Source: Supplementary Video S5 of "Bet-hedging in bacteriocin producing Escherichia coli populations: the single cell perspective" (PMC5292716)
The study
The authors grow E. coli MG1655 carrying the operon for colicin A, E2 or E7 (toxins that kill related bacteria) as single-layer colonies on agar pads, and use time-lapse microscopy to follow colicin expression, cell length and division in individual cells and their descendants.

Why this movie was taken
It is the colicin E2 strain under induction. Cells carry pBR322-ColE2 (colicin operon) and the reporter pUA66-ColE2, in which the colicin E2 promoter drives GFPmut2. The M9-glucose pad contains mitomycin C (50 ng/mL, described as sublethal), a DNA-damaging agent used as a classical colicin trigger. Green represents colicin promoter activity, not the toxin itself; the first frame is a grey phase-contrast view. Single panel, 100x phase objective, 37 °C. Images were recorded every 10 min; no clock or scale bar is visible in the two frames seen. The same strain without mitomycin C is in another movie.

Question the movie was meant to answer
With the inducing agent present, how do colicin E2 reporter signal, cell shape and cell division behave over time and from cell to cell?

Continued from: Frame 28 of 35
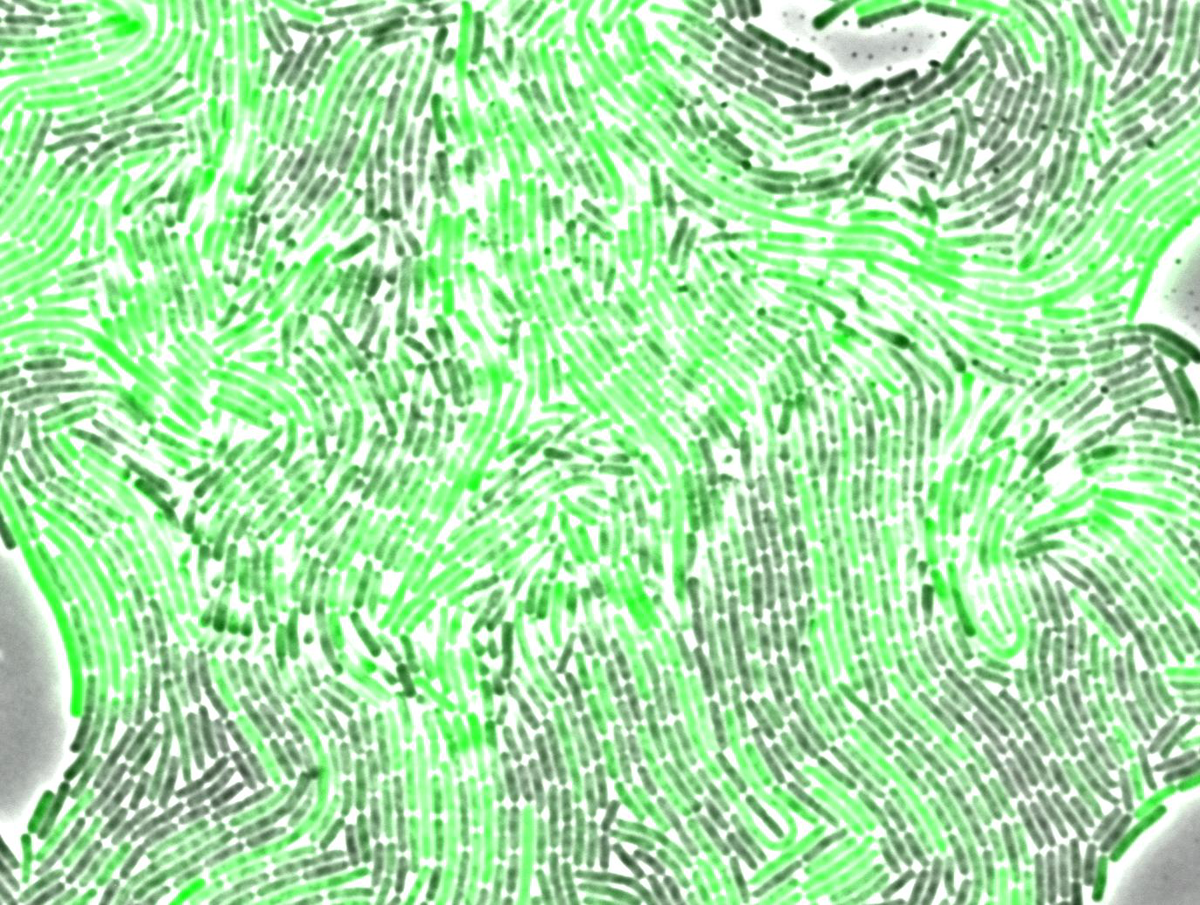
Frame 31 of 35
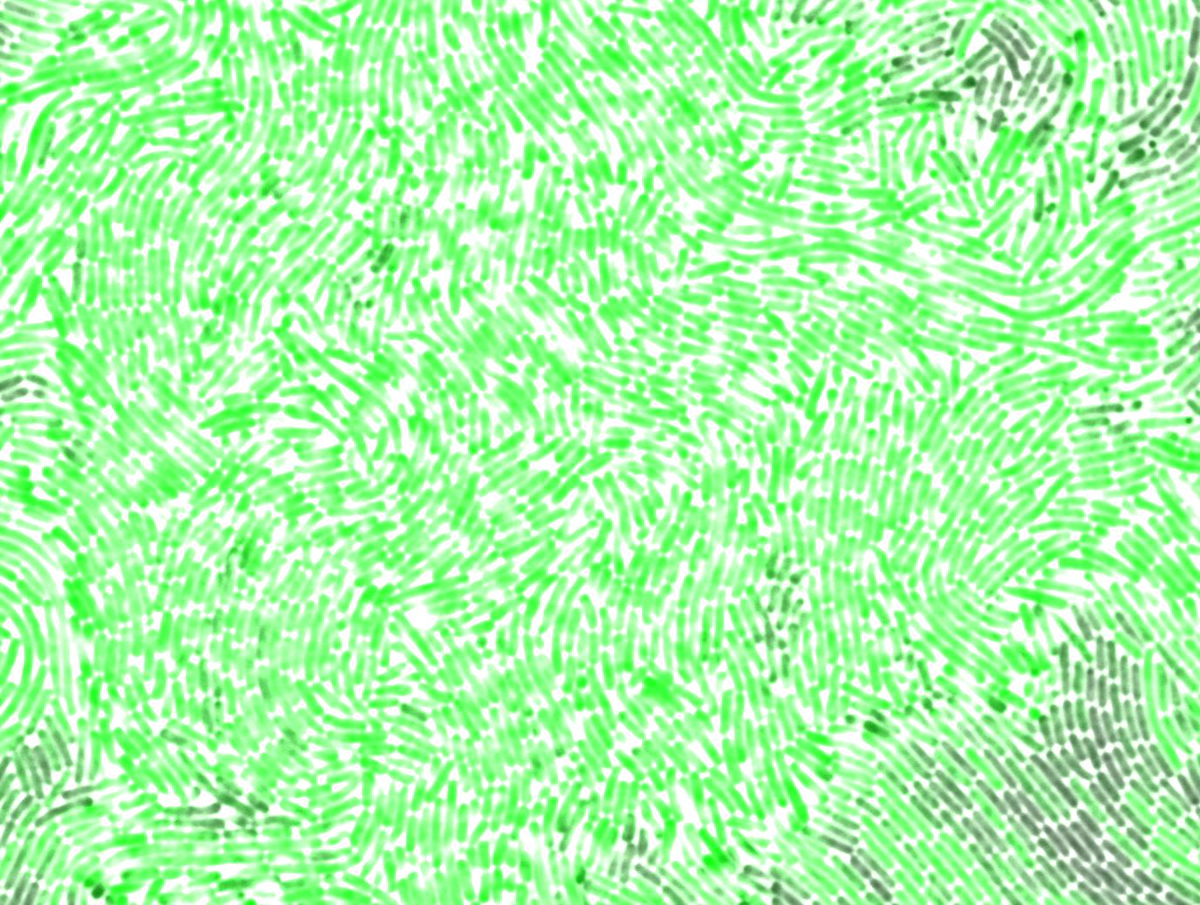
The buckled, multilayered state now sweeps outward through most of the colony, and GFP rises with it. The front of tilted, overlapping rods advances into the outer ranks that had stayed flat, as growing cells close the remaining gaps and lose free space to expand into.

Brightening does not wait for the front. Flat, parallel ranks below the centre and toward the lower right gain GFP over two or three frames before they lose order, although growth alone should dilute it, while the ranks furthest out lag behind. Glow from the nearby stack or inward shifts in which cells occupy a place could cause this, but so could real promoter firing. In other work at low mitomycin C, nearly all cells eventually express colicin E2, each at its own time [PMC4353708]. Stacking and late induction therefore probably both contribute, and monolayer resolution is gone where it would separate them.

The long edge filament at the left still has no septum in frame 29, where it curves around the closing gap, more than five ordinary cell lengths in view. In frame 30 a dim cell sits inside that gap, so neighbours still differ strongly. Apparent short lengths elsewhere are unreliable because rods tilt. No ghosts are evident, though overlying cells could hide lysis.

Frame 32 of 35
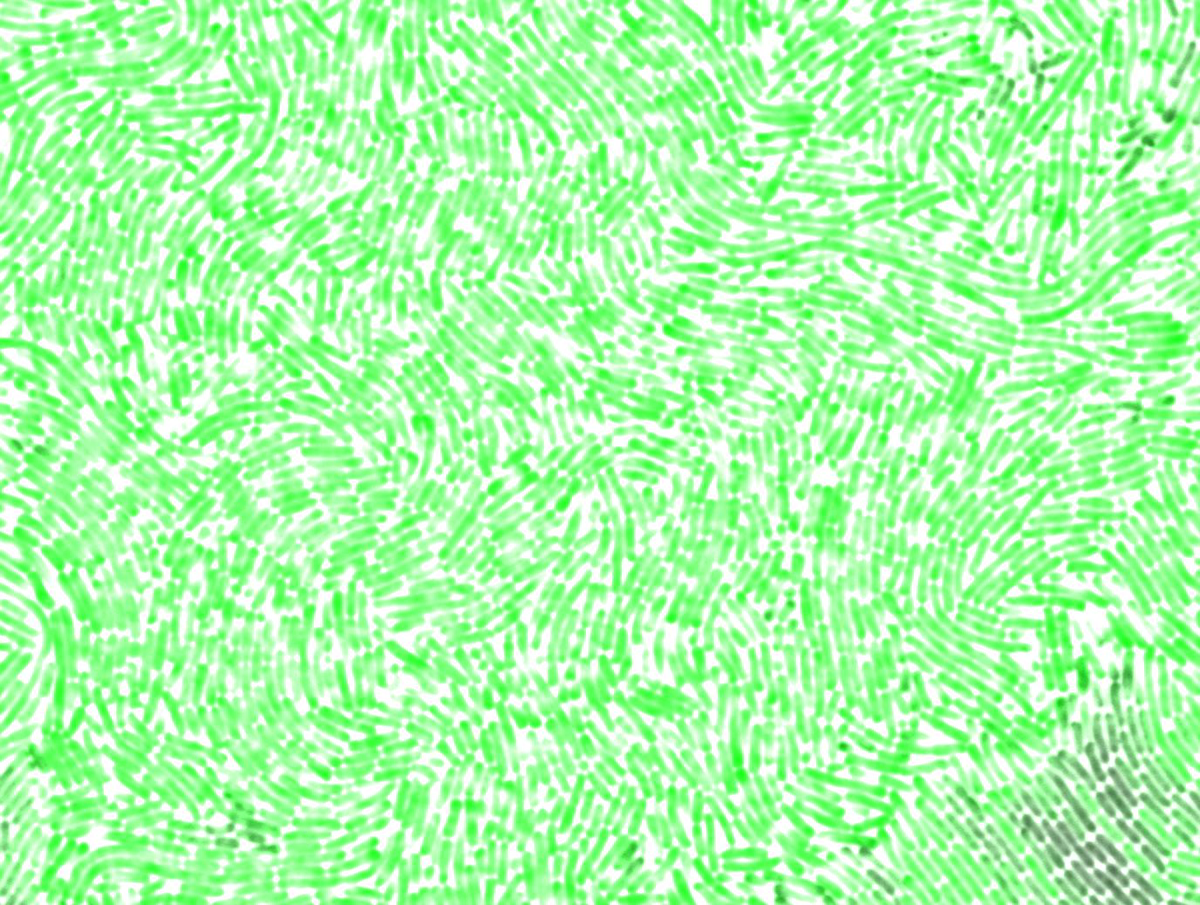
The multilayer is consuming the last dim, flat refuges while the colony keeps growing outward. At the lower right, the block of short, parallel, reporter-poor rods is pushed outward by roughly a cell length or two and shrinks from its inner side, where bright, tilted and overlapping rods now lie. Its core remains dim and septate, with brighter cells still mixed in, so cells sharing the same crowded, drug-containing pad still differ in promoter output. Parallel rows on the flank of the block also turn brighter while they are still in order.

The small dim clusters inside the disordered zone, and much of the upper-right one, have nearly vanished in one step. Overlying or underlying cells adding their GFP would explain so sudden a loss, but late LexA release in the dim cells would add to it, and saturated signal hides how much each cell contributes. Some dim cells at the margins may simply have been pushed out of view.

A curved bright strand remains near the left margin, but crowding means it cannot be confirmed as the earlier edge filament, so that cell's fate is unknown. No lysed ghosts are evident, so widespread reporter signal still does not show toxin release.

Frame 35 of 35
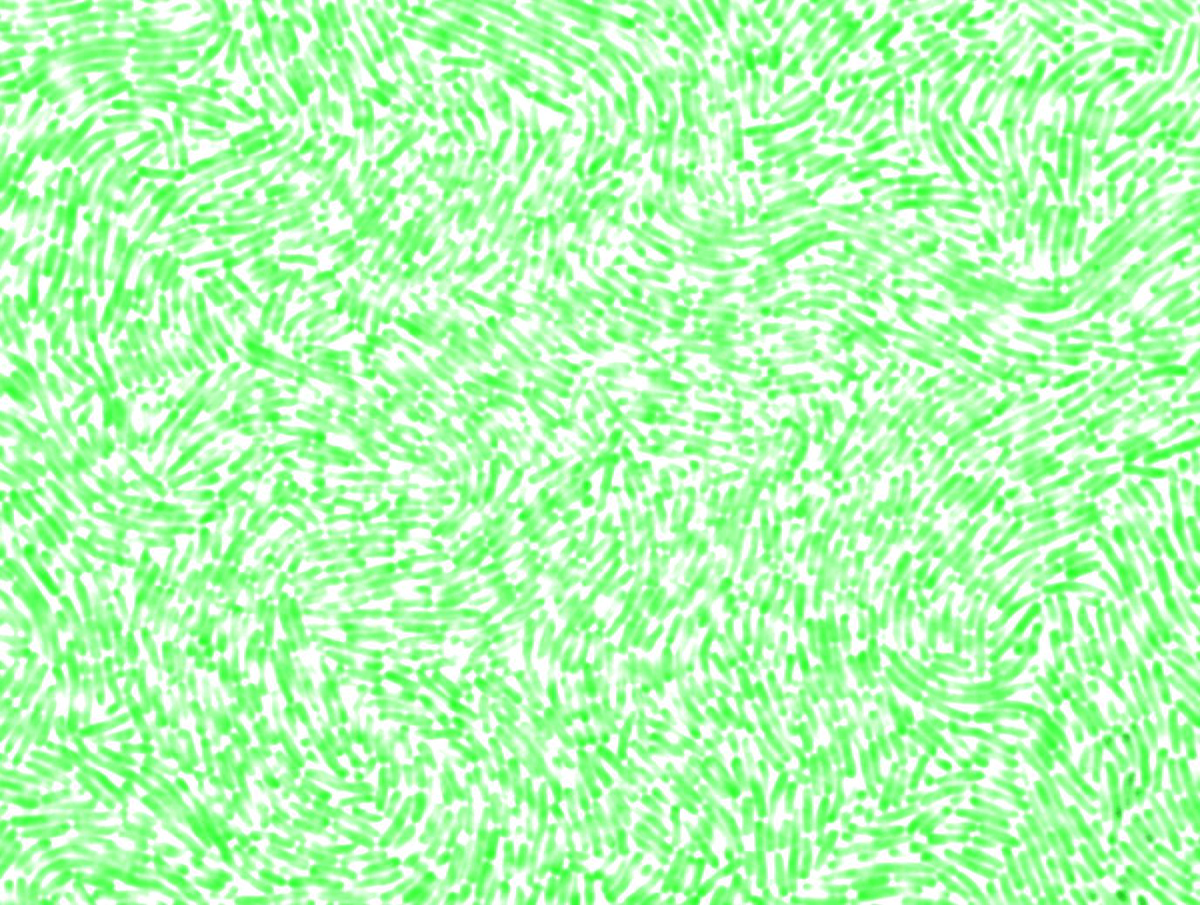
The colony ends as a crowded, buckled mass in which almost no reporter-poor cells remain visible. The last dim block lost its parallel order first: its rods tilted and loosened while still dark, then dwindled to a handful, and only one or two darker cells are left near that edge. Tilting alone therefore does not raise a cell's signal. Light from overlapping neighbours, expulsion beyond the field and late LexA release could each contribute. Near-saturated GFP also hides real differences among bright cells, so the movie cannot apportion them.

Most traceable rods remain short, even amid strong reporter signal, so mitomycin C at this dose has not imposed general SulA arrest. The edge filament can no longer be followed, so whether it ever divided is unknown.

Overall, the readable monolayer showed patchy promoter firing, delayed division in some bright cells, and one bright edge filament that kept growing for several frames without a septum. No lysed ghosts are evident, so toxin release remains undemonstrated.

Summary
In this strain, DNA damage makes RecA trigger LexA self-cleavage, which frees the colicin E2 promoter and, with other SOS genes, the division inhibitor SulA. That pathway is known from other work; the movie shows only promoter-driven GFP and cell shape. Taking 10 min per frame, two founders grew and divided, reaching about eight cells by 60 min and 25–30 by 110 min, a doubling time near 30 min despite mitomycin C. GFP rose first in the daughters of the initially dimmer founder, then in one of the other founder's lineages; one cell of the last, dim lineage lit up at 80–100 min and became the bright flank group, while her sister stayed dim. By 160–200 min bright cells had appeared in separate places, while the ranks buckled into folds. At 230 min many interior cells had dimmed, probably by growth dilution, while a minority stayed bright and some grew long. On the far arm, long bright cells divided late and then began to fade; at the left edge, one bright cell kept growing as a filament without a septum from about 240 to 280 min. From 240–250 min crowded cells tilted and overlapped, and this state spread outward. By 340 min nearly all visible cells looked bright. No lysed ghosts were seen.

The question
The movie answers the question partly. With mitomycin C present, reporter signal differs between cells, even sisters, and shifts over time: patchy in frames 7–25, then nearly universal in frames 31–35. Stacking and saturation make that rise unsafe to read as synchronized induction, but stacking is unlikely to be the whole cause: flat ranks brightened before they lost order, and the untreated E2 colony in Video S1 also becomes multilayered yet stays mostly dim, with only a few percent of its cell area strongly bright. Most cells remain short rods and keep dividing. Some bright cells delay division and later divide (frames 19–24), and one blocks it for at least four frames (25–29), but dim cells can also be long, so the link is loose. The untreated colony expands at a similar rate per frame, about 1.25-fold, has similar typical rod lengths by rough outline, and also forms occasional long bright cells. The drug therefore appears to raise how many cells fire rather than slow the colony. That is one colony each, and display settings may differ, so per-cell fluorescence and lineage measurements are needed. Release and lysis remain undemonstrated.

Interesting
First, the outermost rows look dimmer than the interior along much of both flanks in frame 21. The untreated colony shows the same dim rim, so mitomycin C is not needed for it. Glow from packed neighbours is a likely cause, though edge cells may also dilute GFP through faster growth. My confidence is low. Confocal imaging beside a constitutive reporter would separate these.

Second, a coherent block of short, nearly GFP-free rods persists within the bright colony at frame 31. These may be kin sharing a silent promoter state, or a lineage that lost the reporter plasmid. The block is clear, its cause is not; an earlier dim lineage did fire, so dimness alone does not mean plasmid loss. Lineage tracking, plus a constitutive marker on the reporter plasmid, would test it.

Third, strong promoter activity brings no visible lysis over about 340 min. In other work, CsrA holds back translation of the colicin E2 lysis gene and sets the delay between toxin production and release [PMC5916893], which could separate transcription from release here. My confidence is moderate in the monolayer and low after stacking. Propidium iodide and a lysis-protein fusion would test it.

